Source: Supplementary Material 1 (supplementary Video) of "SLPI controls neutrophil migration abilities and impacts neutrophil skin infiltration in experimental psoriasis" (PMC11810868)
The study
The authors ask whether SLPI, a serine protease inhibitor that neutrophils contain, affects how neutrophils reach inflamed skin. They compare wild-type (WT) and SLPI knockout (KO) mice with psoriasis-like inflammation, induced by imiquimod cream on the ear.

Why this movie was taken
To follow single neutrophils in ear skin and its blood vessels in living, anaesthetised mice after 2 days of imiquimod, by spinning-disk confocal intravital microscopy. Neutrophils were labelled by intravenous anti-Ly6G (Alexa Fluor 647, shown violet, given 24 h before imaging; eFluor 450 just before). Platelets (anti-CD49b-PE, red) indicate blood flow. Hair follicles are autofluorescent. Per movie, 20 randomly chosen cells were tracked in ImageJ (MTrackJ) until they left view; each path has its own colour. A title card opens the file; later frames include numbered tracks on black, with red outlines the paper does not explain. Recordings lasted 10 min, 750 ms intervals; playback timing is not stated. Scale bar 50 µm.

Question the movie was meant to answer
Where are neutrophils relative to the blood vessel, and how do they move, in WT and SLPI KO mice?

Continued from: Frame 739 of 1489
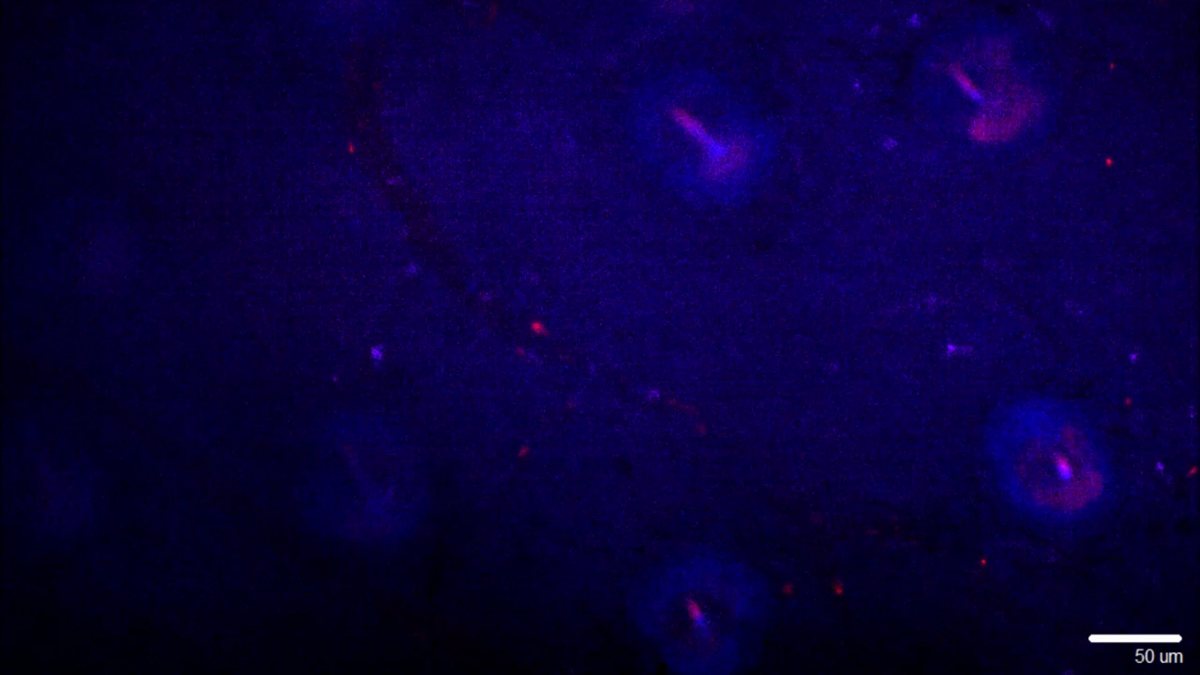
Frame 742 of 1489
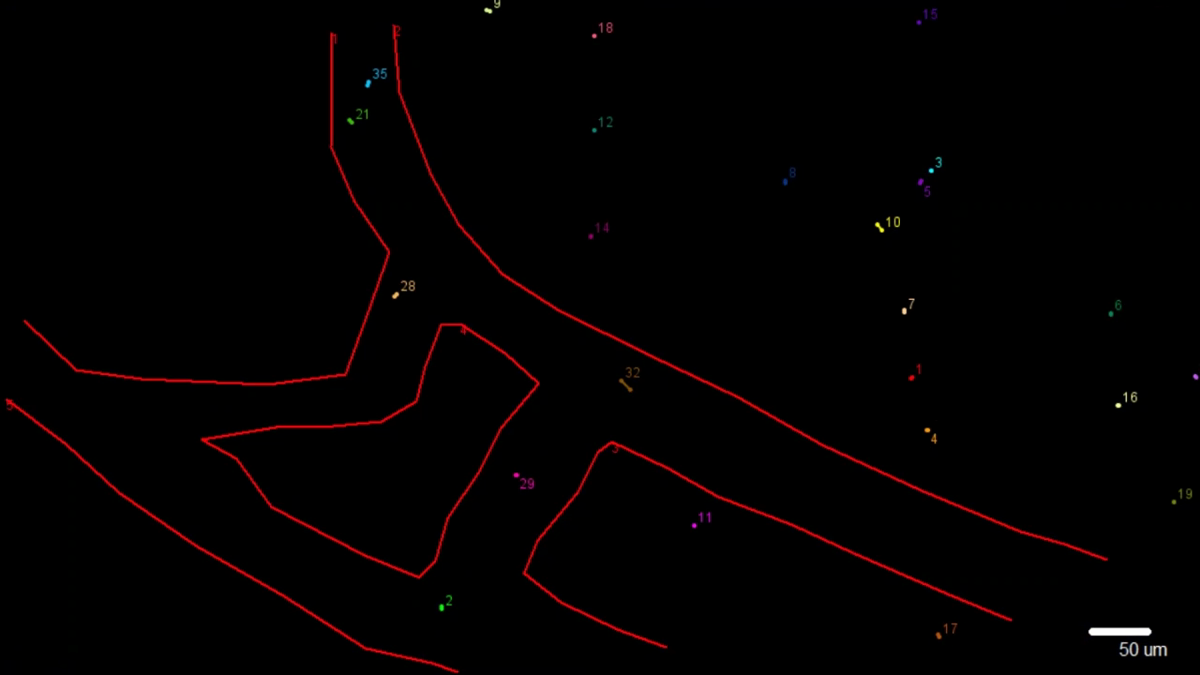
The wild-type neutrophils are distributed across both compartments, supporting my last note, but the dermis holds the larger share. The authors' tracks begin here, and their unexplained outlines follow the course of the platelet-marked venule and its thin branches, so they probably mark vessel walls. If so, the venule belongs to a branching network that platelets alone showed only in part. About two dozen tracks have started: six lie within the outlined channels and the rest outside. The neutrophil that climbed toward the venule and turned back began where track 28 starts, inside an outlined branch. Many other neutrophils seem to have left the blood before recording, as expected after two days of imiquimod, although one above or below a vessel would look intravascular.

The first steps are mostly too small to resolve. Neutrophil 32, within a channel, and neutrophil 10, in the tissue, have moved farthest, so early displacement alone does not separate compartments. The scale bar here disagrees with the earlier one for the same field, by about one and a half times, so my earlier sizes, distances and speeds may be about a third too low.

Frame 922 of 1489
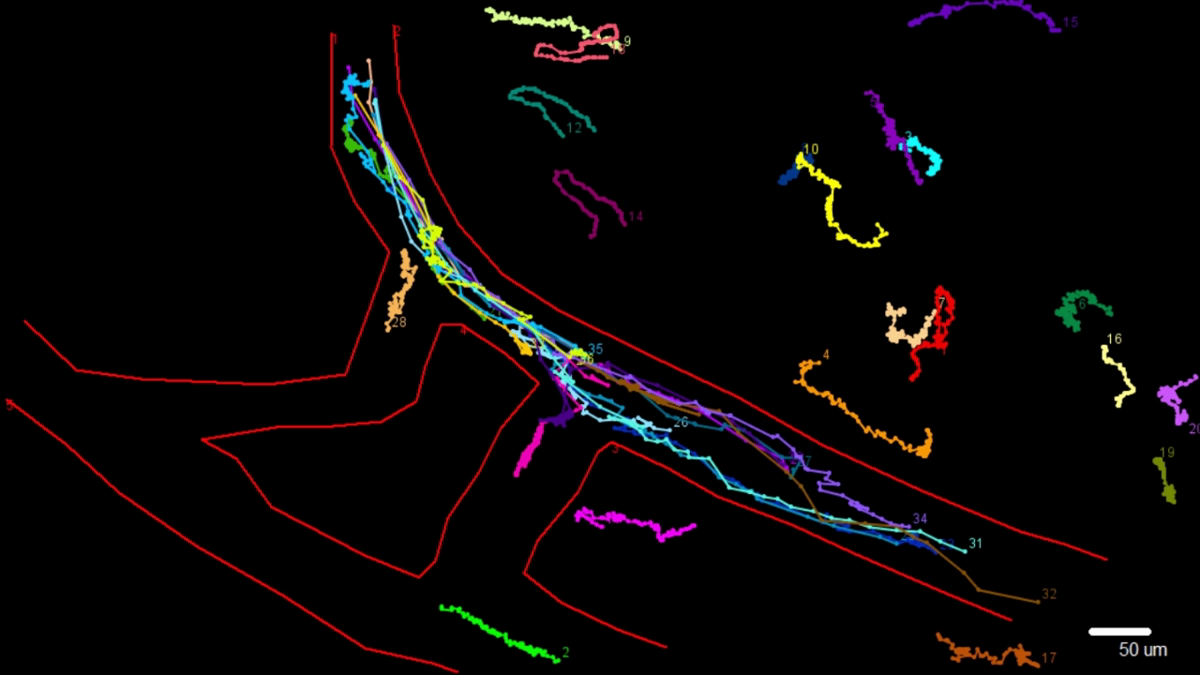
The wild-type neutrophils now separate by how they move. New cells keep entering from the upper vessel arm and nearly all continue down the main channel in jumps broken by arrests, so blood probably carries them between brief holds on the wall. Neutrophil 36 stalls at one place before advancing, 35 lingers near its start and then is released downstream, and 30 dips into a side-branch mouth, lingers there, then rejoins the main channel. This stop-and-go fits integrin bonds repeatedly forming and failing under flow.

Neutrophil 32 goes downstream, back past its start, then away in long steps, as if loosely tethered where flow fluctuates. Two other cells in the outlined network crawl instead: 28 climbs one side branch and turns back, while 29 inches up the other and slips into the main channel late in the interval. Both repeat paths I saw in the tissue.

In the dermis, 12, 14 and 18 make hairpin turns while 4 goes farther, suggesting local cues rather than one shared gradient. No track clearly crosses an outlined wall, so extravasation itself is not seen.

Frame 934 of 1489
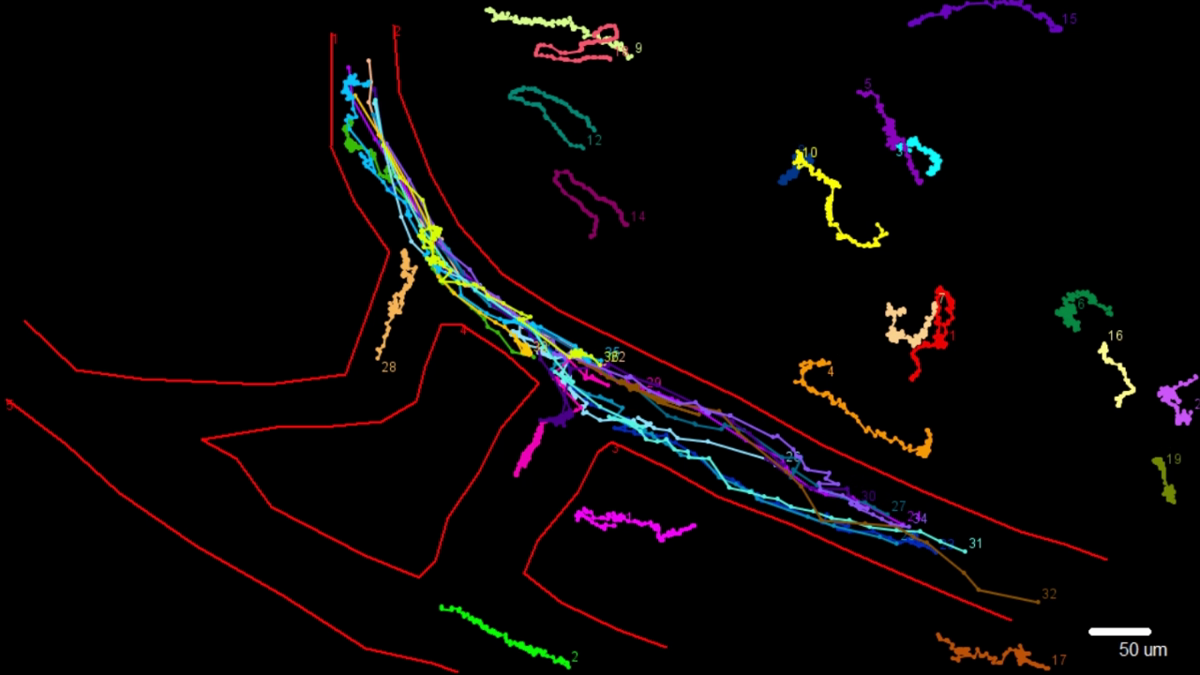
The wild-type venule is passing neutrophils downstream while other cells crawl within the outlined network. Neutrophil 26 lets go and covers about 70 µm in two unequal track steps (nearer 50 µm by the tissue images' scale bar), then nearly stops again. That fits a bond with the wall breaking and recapture farther along. About 100 track positions fill this section, so if it spans the 10 min recording they lie about 6 s apart. Dermal cell 14 then crawls at roughly 10 µm/min, whereas 750 ms steps would make it implausibly fast. On that timing 26 averages 4–6 µm/s, slow rolling or repeated tethering, though a brief free run could hide within a step. Meanwhile 24, 27 and 30 advance in smaller steps, and 35 and 36 barely progress, so adhesion differs between cells sharing one lumen.

Neutrophil 29 slips back and then goes on downstream, repeating the reversal I saw in the tissue. Neutrophil 28 creeps about 25 µm along the side branch, and 2 inches along the lower channel; their short, dense steps suggest integrin-dependent crawling on the wall, although either could lie above or below the vessel. Dermal cells 5, 9, 12 and 14 extend only slightly, and no track crosses an outlined wall.

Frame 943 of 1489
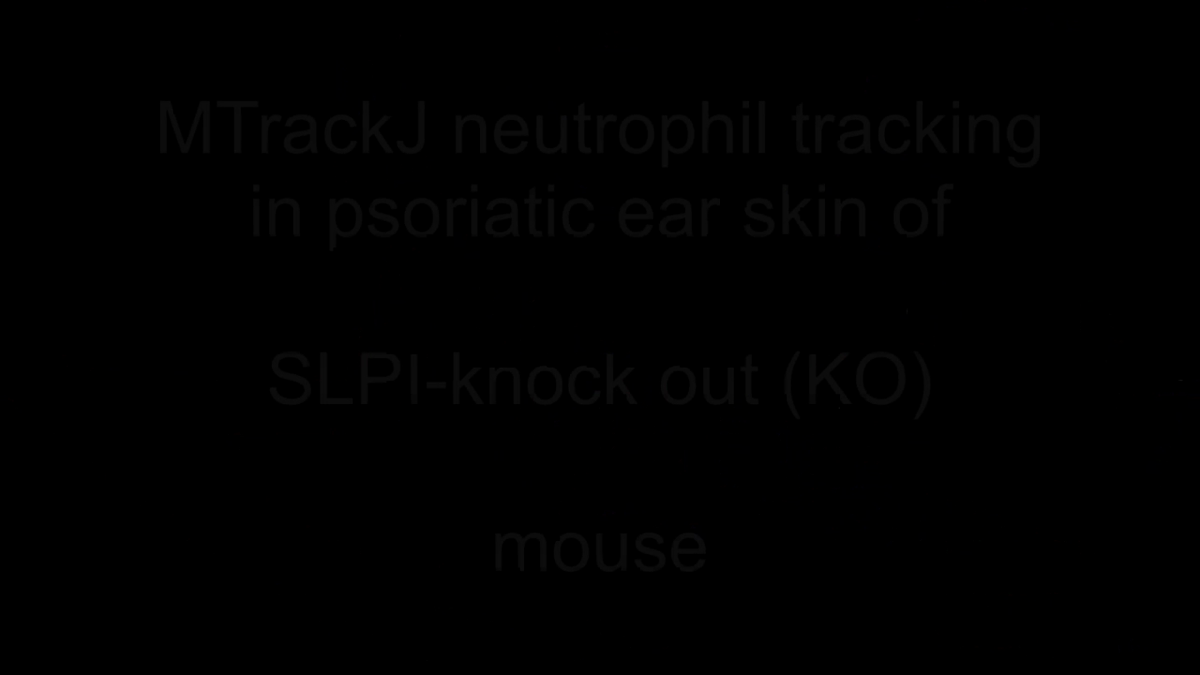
The wild-type record closes with its two behaviours intact. Neutrophil 36 slips a little farther downstream after its near-stall, 28 barely moves at the end of its slow path, and the dermal cells stay local, so wall adhesion and interstitial crawling persist side by side, still with no visible wall crossing.

One correction: I inferred from track counts that the dermis holds the larger share, but cells numbered up to about 20 lie nearly all outside the outlines and higher numbers inside, so the authors probably sampled by compartment. Neutrophil 2 falls in the tissue series, which weakens my wall-crawling reading of it.

The SLPI-KO mouse is now announced, with no tissue yet. If unchecked elastase and cathepsin G cut adhesion molecules, its neutrophils might hold less and cross less; if SLPI instead restrains activation, they might arrest or emigrate more. Flow and vessel size could also differ between two animals.

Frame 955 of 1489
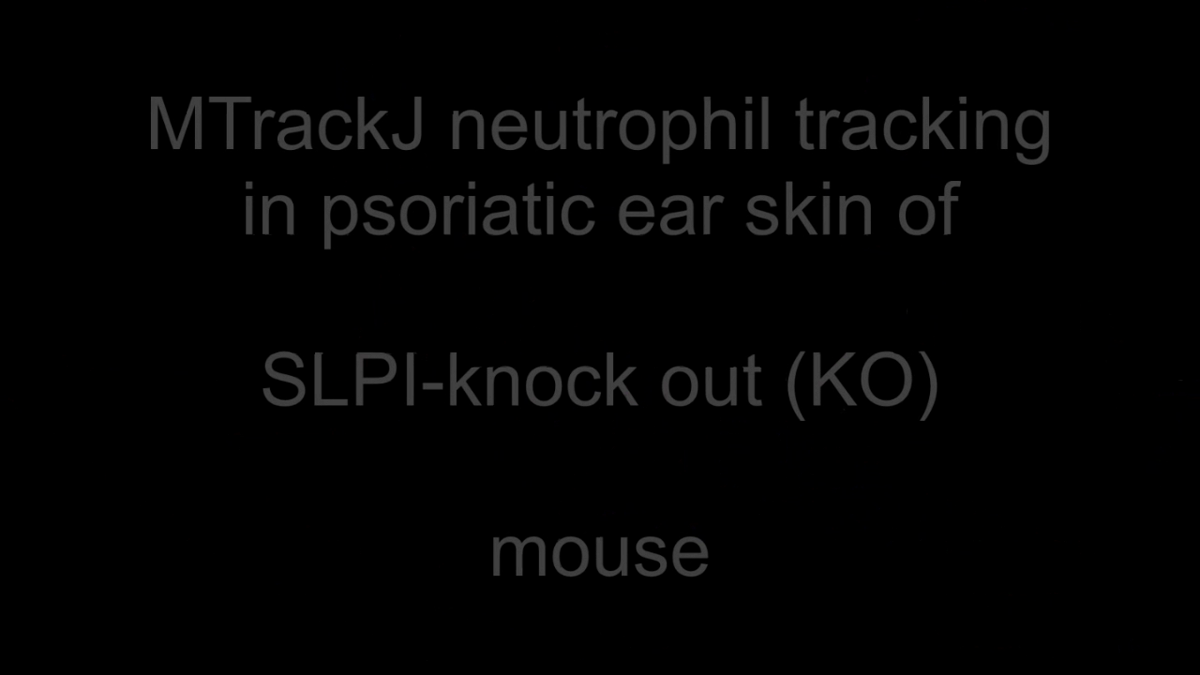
The SLPI-knockout neutrophils are not yet in view: the card naming this mouse has only become easier to read, so nothing can be said about how they hold to the vessel or move through the dermis without SLPI.

One point matters for reading what follows. Neutrophils are not the only source of SLPI, since keratinocytes and other epithelial cells also make it and, in human psoriasis, raise it in lesional skin. If the knockout is body-wide, as the card's wording suggests, these neutrophils will also be moving through skin that lacks SLPI. Any change in adhesion or crawling could then come from the neutrophil itself, or from altered protease activity, chemokines or matrix around it. The movie alone could not separate these; that would need, for example, wild-type and knockout neutrophils transferred into the same host.

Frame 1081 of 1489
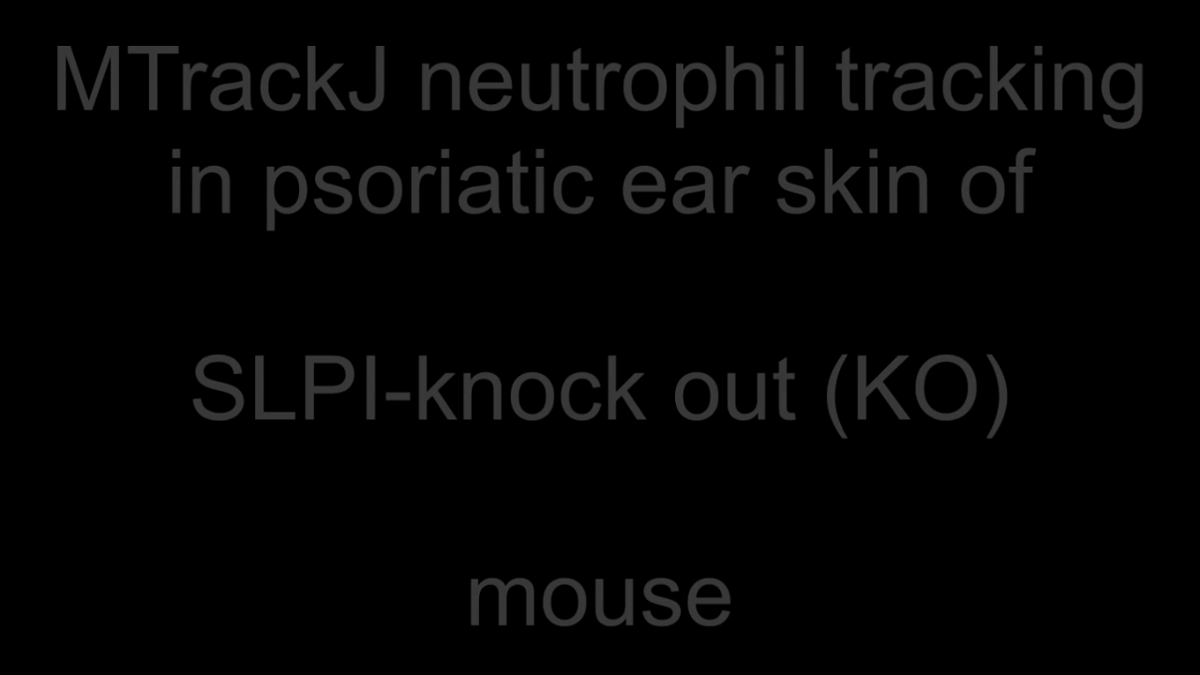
The SLPI-knockout neutrophils have still not been shown: only the card naming this mouse came and went, so nothing is yet known about how they move or where they sit without SLPI.

The wild-type baseline does suggest what a defect at each step would look like. If knockout neutrophils bind the wall poorly, they should run through the lumen with fewer or shorter arrests. If they bind but cannot cross, they should collect on the wall, with few cells in the dermis. If they cross but move poorly through matrix, they should sit just outside the vessel on short tracks. More cells far out in the dermis would instead suggest that SLPI normally restrains recruitment. Since the authors probably chose tracked cells by compartment, the neutrophils in the tissue images will be better evidence of distribution than the number of tracks.

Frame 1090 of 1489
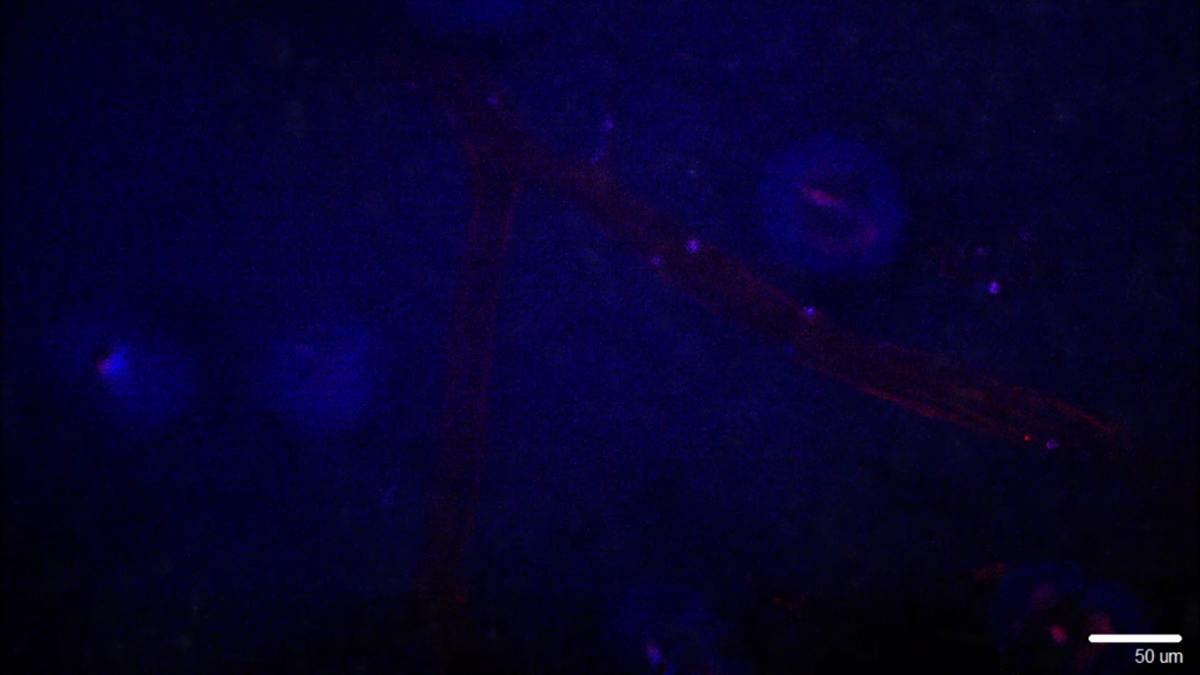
In the SLPI-knockout ear, most of the few visible Ly6G-AF647-positive neutrophils sit on or beside a perfused, branching vessel rather than deep in the dermis. At least three lie along the margins of its right-hand branch and one near the fork. Only a few are clearly outside, including one roughly 40 µm away and an elongated signal pointing toward the vessel, possibly a cell with a trailing tail or two neighbours. Blood is evidently moving, because platelets fill both branches and form fine streaks along the axis of one.

Compared with the wild-type field, this resembles the "bind but cannot cross" pattern, which would fit SLPI helping neutrophils get through or away from the wall. Reduced chemokine drive from the skin could look similar. This is one dim moment in one animal, in which faint dermal cells could be missed, and cells above or below the vessel would appear to be on it. Whether these neutrophils are arrested, crawling or passing cannot yet be judged.

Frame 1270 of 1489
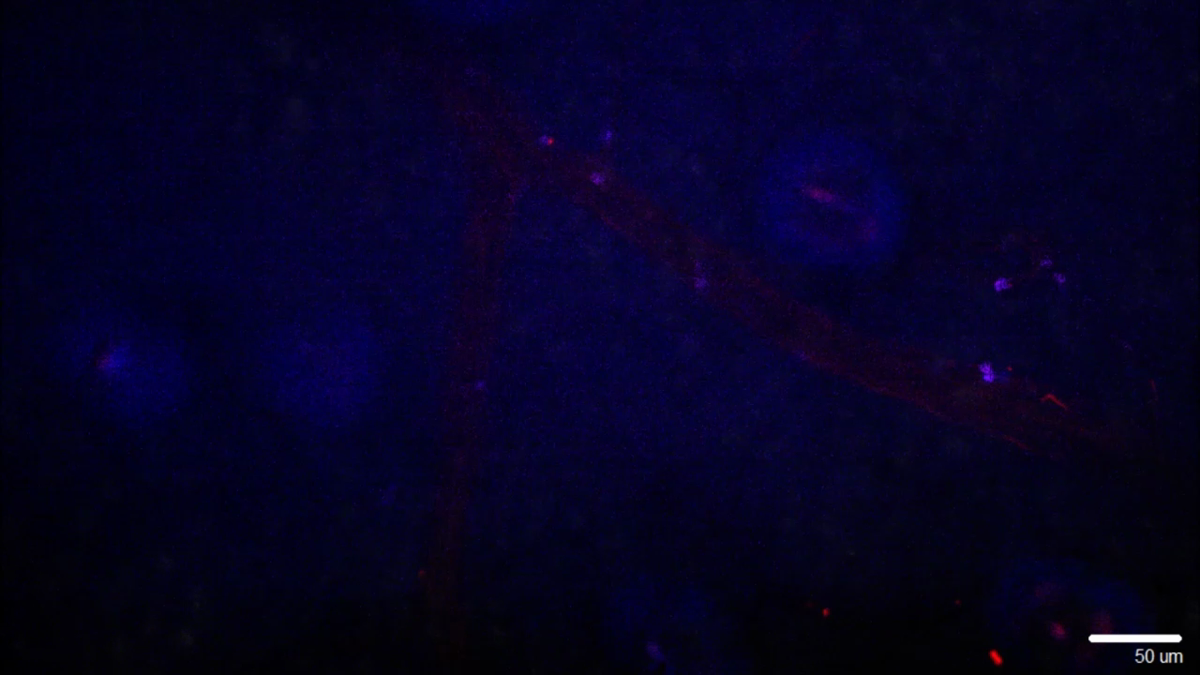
SLPI-knockout neutrophils can reach and hold the vessel wall, but they are not visibly building up in the dermis beyond it. The far upper margin of the right branch is repeatedly occupied, vacated and occupied again, and over the last fifth of the interval a bright cell sits there and ends beside what looks like a second cell. Another stays near the fork for a similar time, consistent with integrin-mediated arrest. In the other branch, what appears to be one cell advances in small steps toward the fork, 35–40 µm in all, as expected of wall crawling. Many others change between samples, suggesting passage or short holds.

I probably misread two signals as dermal: neutrophils in the outlying group line up along a thin, curved CD49b streak, up to four at once, and platelets also line the spur near the fork, so both are probably capillaries.

Large CD49b-bright bodies, about 8–19 µm across, keep flashing up in the vessel and the curved capillary, usually in one sample at a given place. Platelet aggregates or platelet-coated leukocytes carried by blood would explain them. Poor crossing fits better than poor adhesion, although weak skin chemokine signals could do the same, and no crossing attempt is resolved.

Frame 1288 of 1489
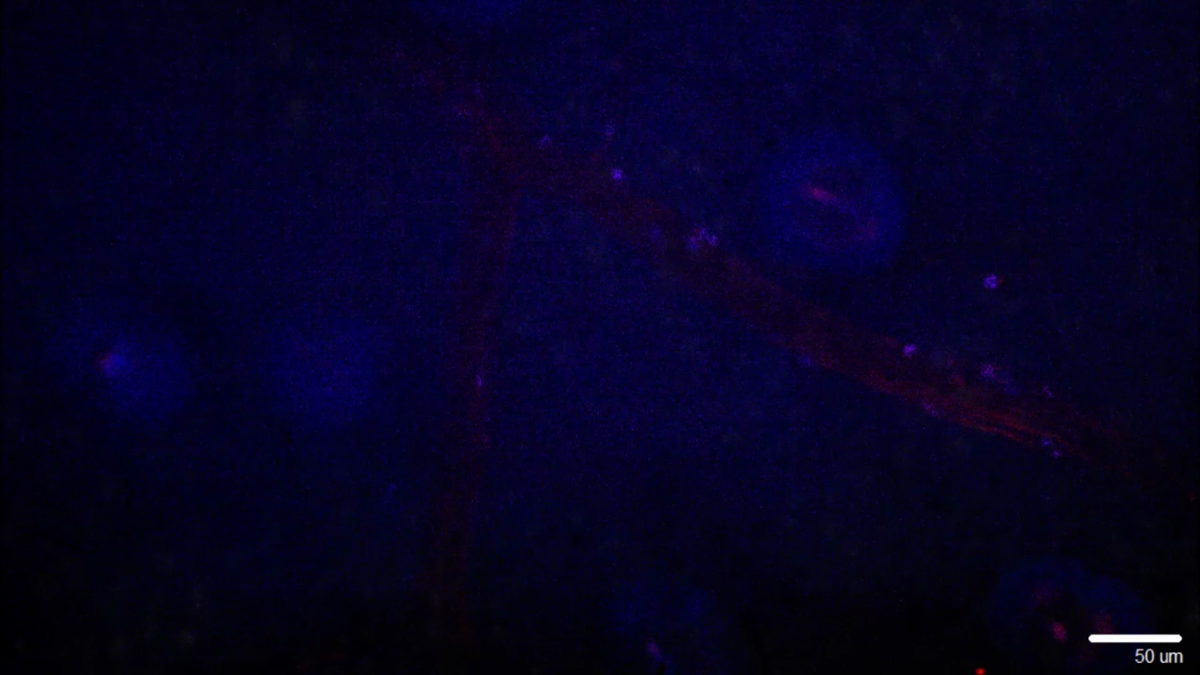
SLPI-knockout neutrophils are mostly translocating along the vessel, while a few hold fast. At the right branch's upper margin, the bright cell seen earlier leaves, and neutrophils appear at successive positions nearer the fork, typically tens of micrometres apart. This fits rolling or repeated tethering toward the fork, though identities can be exchanged between samples. A cell in the other branch moved the same way earlier, so the two branches probably drain together, as in a venule. The vacated margin is reoccupied by the end, so it seems to catch cells repeatedly without keeping them. One neutrophil near the fork, one in the platelet-lined spur beside it and one in the other branch barely move.

The outlying neutrophil creeps only about 5 µm while platelets sweep round a thin curved path beside it, supporting a perfused capillary. Lodging in it or crawling just outside both remain possible. Wall capture and release are therefore working without SLPI, but dermal cells remain scarce and no crossing is resolved.

